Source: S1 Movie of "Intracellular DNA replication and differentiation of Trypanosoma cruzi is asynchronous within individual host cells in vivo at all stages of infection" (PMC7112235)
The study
The authors use parasites engineered to express a bioluminescent/fluorescent fusion protein to follow replication and differentiation of T. cruzi within single host cells, in infected mice and in culture. In the textbook cycle, ovoid non-motile amastigotes divide in the host cytoplasm, then become slender, flagellated, motile, non-dividing trypomastigotes before the host cell bursts.

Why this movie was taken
It is live imaging to complement stained, fixed samples. It shows a cultured MA104 cell (monkey kidney epithelial line) 6 days after infection. Green is T. cruzi (fluorescent reporter, probably mNeonGreen; the strain is not named for this movie); blue is the host cell nucleus (dye not stated). Single panel, widefield time-lapse on an inverted microscope at 37°C and 5% CO2, sequences made with deconvolution software. Scale bar 20 µm. 22 frames; the frame interval and total duration are not given, and no clock is visible in the two frames supplied.

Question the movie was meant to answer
What shapes do the parasites in one infected cell have at this time, and how does each behave?

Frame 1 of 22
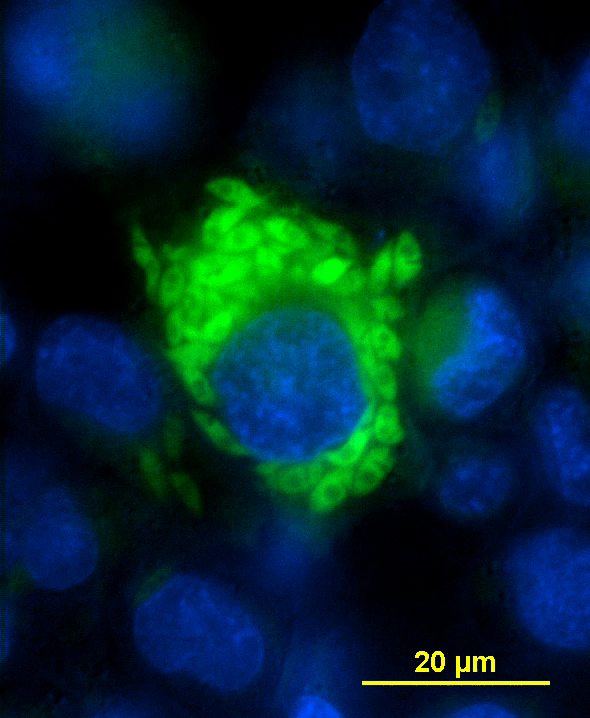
A kidney epithelial cell is serving as a nursery for *Trypanosoma cruzi*. After invasion, the parasite escapes its vacuole and multiplies free in the cytosol, drawing on host nutrients. In the textbook sequence, rounded amastigotes with only a short flagellum divide repeatedly, then elongate, grow a long flagellum and become motile, non-dividing trypomastigotes that leave when the host bursts. The movie asks whether the parasites sharing one cell pass through these stages together, by comparing the shape and movement of each.

At day 6 the infection is advanced: dozens of reporter-expressing parasites fill the cytoplasm and wrap around a single host nucleus. The nucleus is intact but not evenly rounded: one lower corner is flattened where a slender parasite lies steeply between it and the ovoids, possibly pressing on it. The parasites still sit in a compact mass, so the host has probably not ruptured, while most neighbours carry few or none.

The population already looks mixed. Many parasites are ovoid, about 4–5 µm long, and consistent with amastigotes; dark interior patches probably mark organelles that exclude the reporter, such as the nucleus. Others at the edge of the mass and beside the nucleus are narrower with tapered ends, possibly differentiating forms, although an ovoid cell seen at an angle could look similar. Fainter spindle-shaped parasites lie just outside the main mass, perhaps in a neighbouring cell. Shape alone cannot establish stage, and motility must come from later frames.

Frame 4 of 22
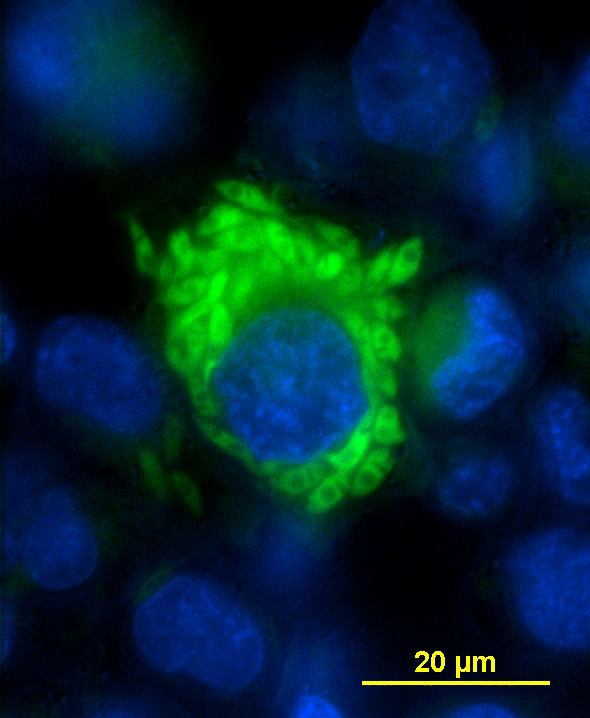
The parasites in this host cell now differ in behaviour as well as shape. Beside and above the nucleus on one flank, slender forms change position and orientation from frame to frame, and one appears strongly curved before straight, tapered bodies lie there. A second site is active too: at the lower corner of the nucleus a slender parasite swings from steep to nearly flat beneath the nucleus and back to steep. The flattened part of the nuclear edge shifts up the flank, by about 0.5 µm, when the parasite turns steep, so it probably presses on the nucleus. The ovoids around it, on the opposite flank and below the nucleus, barely move, so stage drift or bulk cytoplasmic flow is unlikely. The slender parasites are probably moving themselves: in trypanosomes, a flagellum attached along the body bends the cell as it beats. No flagella are resolved here, and some neighbours may simply be pushed aside.

This supports motile, trypomastigote-like forms sharing the cytoplasm with amastigote-like cells, so differentiation is probably not synchronous. Shape still needs caution: one parasite at the edge goes from ovoid to tapered within a frame or so, more likely by rolling than differentiating. The mass stays confined, with no rupture or clear division.

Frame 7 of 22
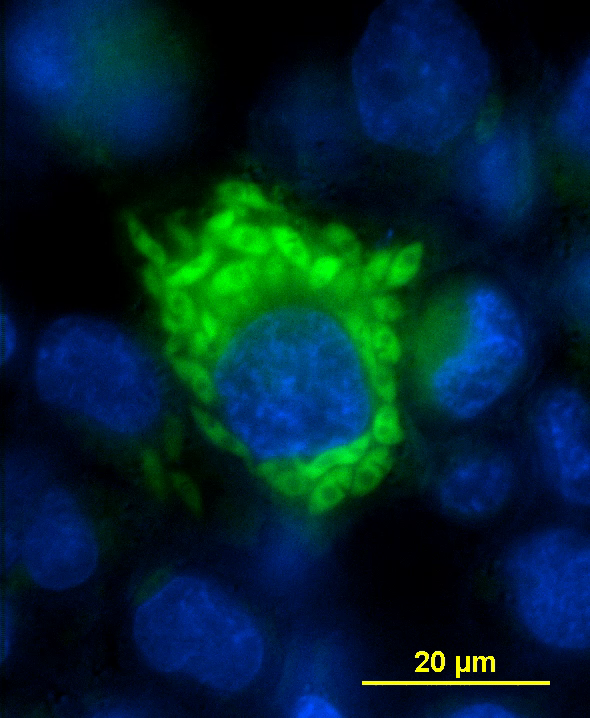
The slender parasites are actively bending, which strengthens the case that flagellated, trypomastigote-like forms share this cytoplasm with amastigote-like ones. Along the upper flank of the mass, one takes on an S-shape roughly 10 µm long, then is gone a frame later, leaving only shorter bodies there. A passively pushed ovoid would hardly form such a bend; a beating flagellum attached along the body probably does, and the parasite then swims off or leaves the focal plane.

The slender parasite at the nuclear corner also flexes, sinking from the corner to lie flat beneath the nucleus, squeezed between it and the ovoids. The nuclear edge answers in place: the corner rounds out while the underside is pushed inward by about half a micrometre, as expected if the parasite presses on it. On the far lower flank, a tapered parasite drawn out thinly along the nucleus shortens again, so it is not entirely at rest.

The ovoids on the opposite flank and below the nucleus hold their places, as expected of amastigotes. The faint tapered parasites outside the mass also stay still, so a tapered outline alone does not predict motility. Neither division nor host rupture is evident.

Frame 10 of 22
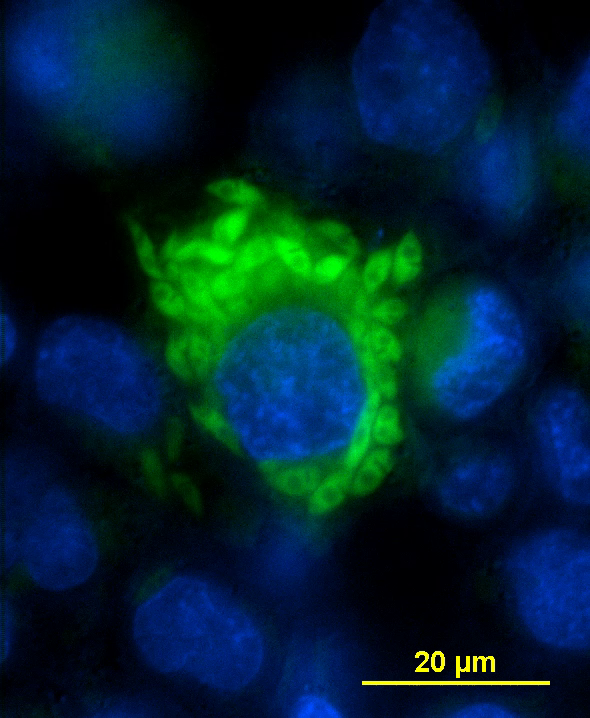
The slender parasite beside the host nucleus retraces its path, strong evidence of self-propelled movement in this cytoplasm. It first lies beneath the nucleus, then turns up along the flank again and wedges, about 9 µm long, between the nuclear edge and the ovoids. The nucleus flattens against it on the flank, by a few tenths of a micrometre, while the underside it has left bulges back. This supports the earlier suggestion that the parasite presses on the nucleus, and the beating flagellum probably supplies the force. The neighbouring ovoids hardly shift, so bulk flow is a poor explanation.

The spindle-shaped parasite at the outer edge of the mass also bends, with a narrow tail curving back toward the mass, and then straightens. It is therefore capable of active movement although its body keeps its place.

On the upper flank, tapered parasites keep reorienting, though crowding prevents following each one. Below them, an elongated body beside the nucleus disappears and two rounded parasites appear side by side. They could pass for a dividing pair, but no furrow forms in view, and rearrangement or a focus change is likelier. The host remains unruptured, so this motility clearly precedes its release of parasites.

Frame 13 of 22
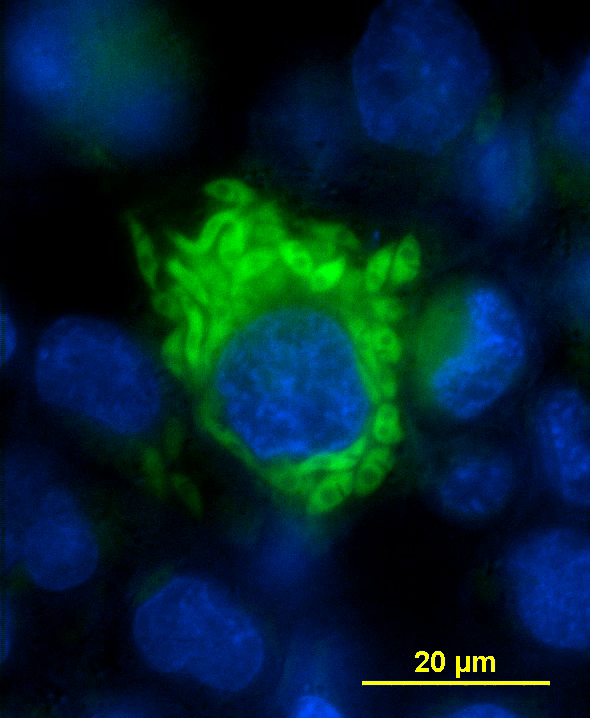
The slender parasite wedged beside the nucleus probably reverses its path, sliding back around the corner and ending up curved beneath the nucleus while the adjacent ovoids hold their places. The nucleus's flattening goes with it: its lower edge is now bowed inward along the parasite. This strengthens the idea that motile parasites press on the nucleus, and suggests it yields and partly recovers. Trypanosomes can turn or reverse their flagellar beat, but which end leads is not visible here.

On the opposite upper flank, several slender parasites bend at once. One forms an S roughly 10 µm long and another lies wavy beside the nucleus, so active bending is not confined to one individual. The wavy body occupies the place of the paired rounded parasites noted earlier, making rearrangement or changing focus still likelier than division. The tapered parasite on the far lower flank is again drawn into a thin profile hugging the nucleus, so it probably slides or rolls repeatedly in that one place. The mass remains confined, without visible rupture.

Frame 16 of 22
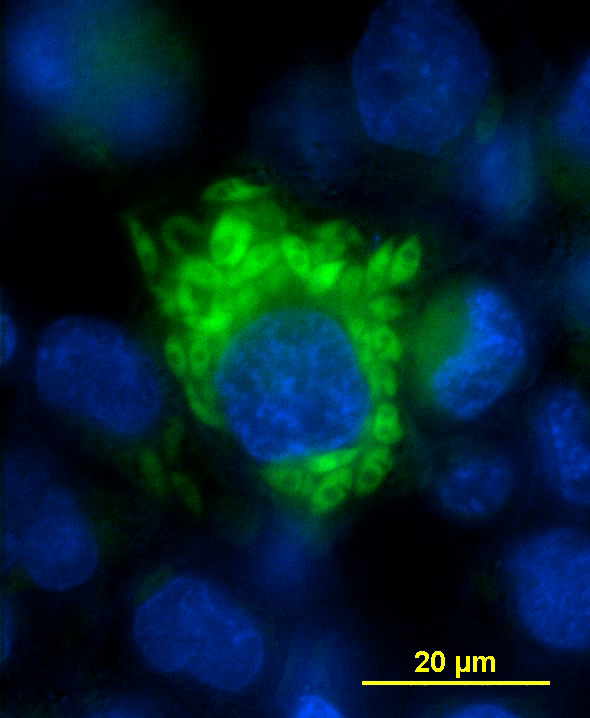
The slender parasite beneath the nucleus is still shuttling within a narrow space, which suggests confined, self-propelled movement. It flexes under the nucleus, turns up into the gap at the nuclear corner beside the ovoids, then appears beneath again as a short, nearly straight body. As it flexes, a thin tip pokes down between two of the lower ovoids and briefly nudges them, so passive displacement is a real cause of small ovoid movements. The underside of the nucleus moves inward by a few tenths of a micrometre, but no full recovery follows when the parasite changes place. The ovoids otherwise keep their places, as amastigote-like cells would.

On the opposite upper flank, the S-shaped parasite is probably the one that next bends into a U closer to the middle of the mass. A faint hook about 4 µm across then appears near the edge, so bending there is tight as well as frequent. The thin body hugging the nucleus's lower flank withdraws, probably by moving, while two ovoid profiles lie higher up. These could be amastigotes or slender cells seen partly end-on; no furrow shows division. The spindle at the mass's outer edge keeps its place, and the host remains unruptured.

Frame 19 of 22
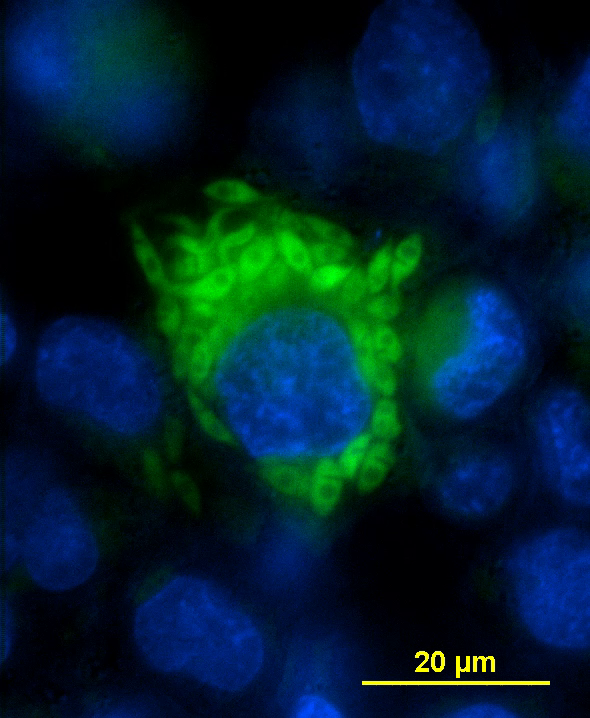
The motile parasites keep working over the same confined spaces, and none makes net progress out of the host, as expected if the host membrane and crowding still hem them in. The parasite beneath the nucleus returns to the corner, where the nuclear edge dips against it. It then pivots and pushes a thin tip between two flank ovoids as far as the edge of the mass, briefly displacing one of them, before withdrawing to wedge steeply below the corner, whose outline rounds out again. The lowest ovoid swings upright beside it, probably pushed.

On the far lower flank, a thin parasite extends along the nucleus where one had withdrawn, so that site is probably also visited repeatedly. The spindle at the outer edge trails a long, narrow tail into the mass. A bar that excludes the reporter, possibly the kinetoplast, lies on the other side of its nucleus from this tail; that order would suit a trypomastigote, though the tail could belong to a crossing neighbour.

In the upper flank, a broad ovoid gives way to narrower, tapered bodies within one frame. That is too abrupt for differentiation and fits a slender cell turning, or cells changing focus. Several tapered parasites above the nucleus, by contrast, stay in place. They may be intermediates without effective flagellar beating, or trypomastigotes at rest or jammed. There is no clear division or rupture.

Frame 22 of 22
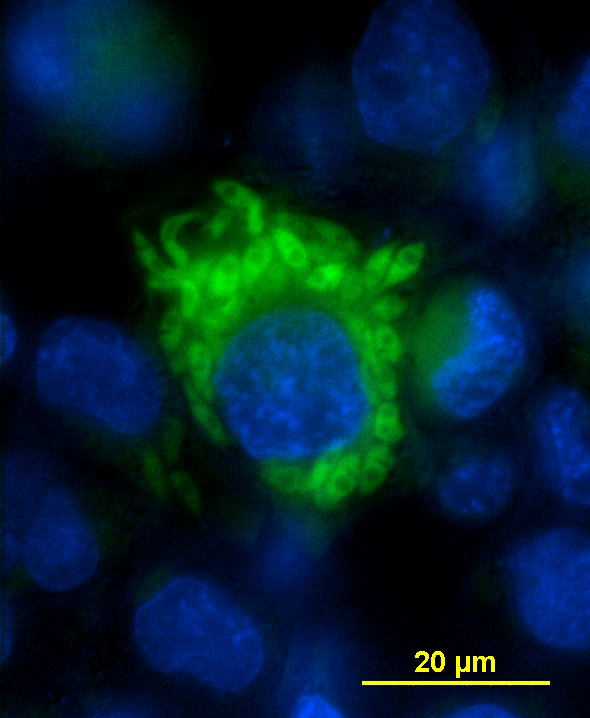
The host cell ends the movie unruptured and still holding a mixed parasite population, with motile slender forms beside parasites that hardly move. The slender parasite stays wedged at the nuclear corner, where the edge is flattened against it, then leaves that spot by the last frame. A slender body, probably the same one, now lies beneath the nucleus beside the lowest ovoid. The nuclear deformation moves too: the corner partly recovers while the underside is pushed inward by about 0.6 µm, so the nucleus still yields wherever the parasite lies.

In the upper flank, one parasite curls into a crescent and a thin arch about 5 µm across later appears near the edge, again consistent with flagellar bending. The spindle at the outer edge stays anchored in place, with a narrow body running from its inner end back toward the mass. Having bent before, it looks like a motile cell held or resting there, rather than an immotile one.

The lowest ovoid beneath the nucleus settles back from its upright tilt, then shifts by about 2 µm as the slender body arrives beside it, so a push is the likeliest cause. The opposite flank's ovoids stay put. Together this supports asynchronous differentiation, although stage markers would be needed to confirm it, and no division is seen.

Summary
*Trypanosoma cruzi* multiplies free in the host cytosol as amastigotes, which then become flagellated trypomastigotes. Here, at day 6, one kidney cell holds dozens of reporter-expressing parasites around a single nucleus. From the first frames the population is mixed: ovoid parasites hold their places on one flank and below the nucleus, while slender ones reorient. By frame 5 slender parasites bend actively, probably driven by an attached flagellum. Throughout the movie one shuttles between the space beneath the nucleus and the nuclear corner, and the flattened part of the nuclear edge moves with it. On the opposite upper flank, parasites form an S (frames 5 and 13), a faint hook (frame 16) and a thin arch (frame 22). The ovoids return to their places when the slender parasite pushes a tip between them (frames 14 and 18); only the lowest one beneath the nucleus ends displaced, by about 2 µm. The parasite mass remains confined, with no clear division or host rupture. No interval is given, so speeds are unknown.

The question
The movie answers this partly. Morphology and behaviour are clearly mixed: ovoid, amastigote-like parasites barely move, whereas slender, trypomastigote-like ones bend and travel within the same host cell. Frames 5, 10, 13, 16 and 22 show this best, with frame 1 as the starting arrangement. Tapered parasites of intermediate outline mostly stay put or rock, so shape does not fully predict motility; they could be the epimastigote-like intermediates described inside host cells in other work [PMC11510640]. The coexistence favours asynchronous differentiation. However, no parasite is seen differentiating or dividing, flagella are not clearly resolved apart from possible thin tails, and rolling or focus changes alter apparent shape. A still body need not mean an inert cell, since amastigote flagella beat inside host cells [PMC10128032]. One flank ovoid shows two round reporter-excluding patches throughout; these might be two nuclei, but it never pinches. Stage identity, and whether the ovoids still replicate, therefore remain unproven.

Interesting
1. A motile parasite seems to indent the host nucleus from the first frame to the last. The nuclear edge near it moves by up to about 0.8 µm and varies about twice as much as on the far side. Repeated pressing might strain the lamina or chromatin. I am fairly confident of the deformation, less so of its cause. Volume imaging with labelled lamin and flagellum-impaired parasites would test it.

2. Motile and quiet parasites are partly segregated, with still ovoids lining one flank and most bending on the other. Sister parasites might differentiate together, separate invasions might differ in age, or quiet cells might simply be jammed. The pattern is moderately clear; its cause is a guess. Mixed infection with two reporter strains, plus stage and DNA-synthesis markers, could separate these.

3. A neighbouring host cell has a deeply indented nucleus beside diffuse reporter signal, present throughout. An out-of-focus parasite nest may be pressing on it, or reporter may have leaked from damaged parasites. My confidence is low, because widefield blur could produce the haze. Confocal stacks with a parasite membrane marker would distinguish them.

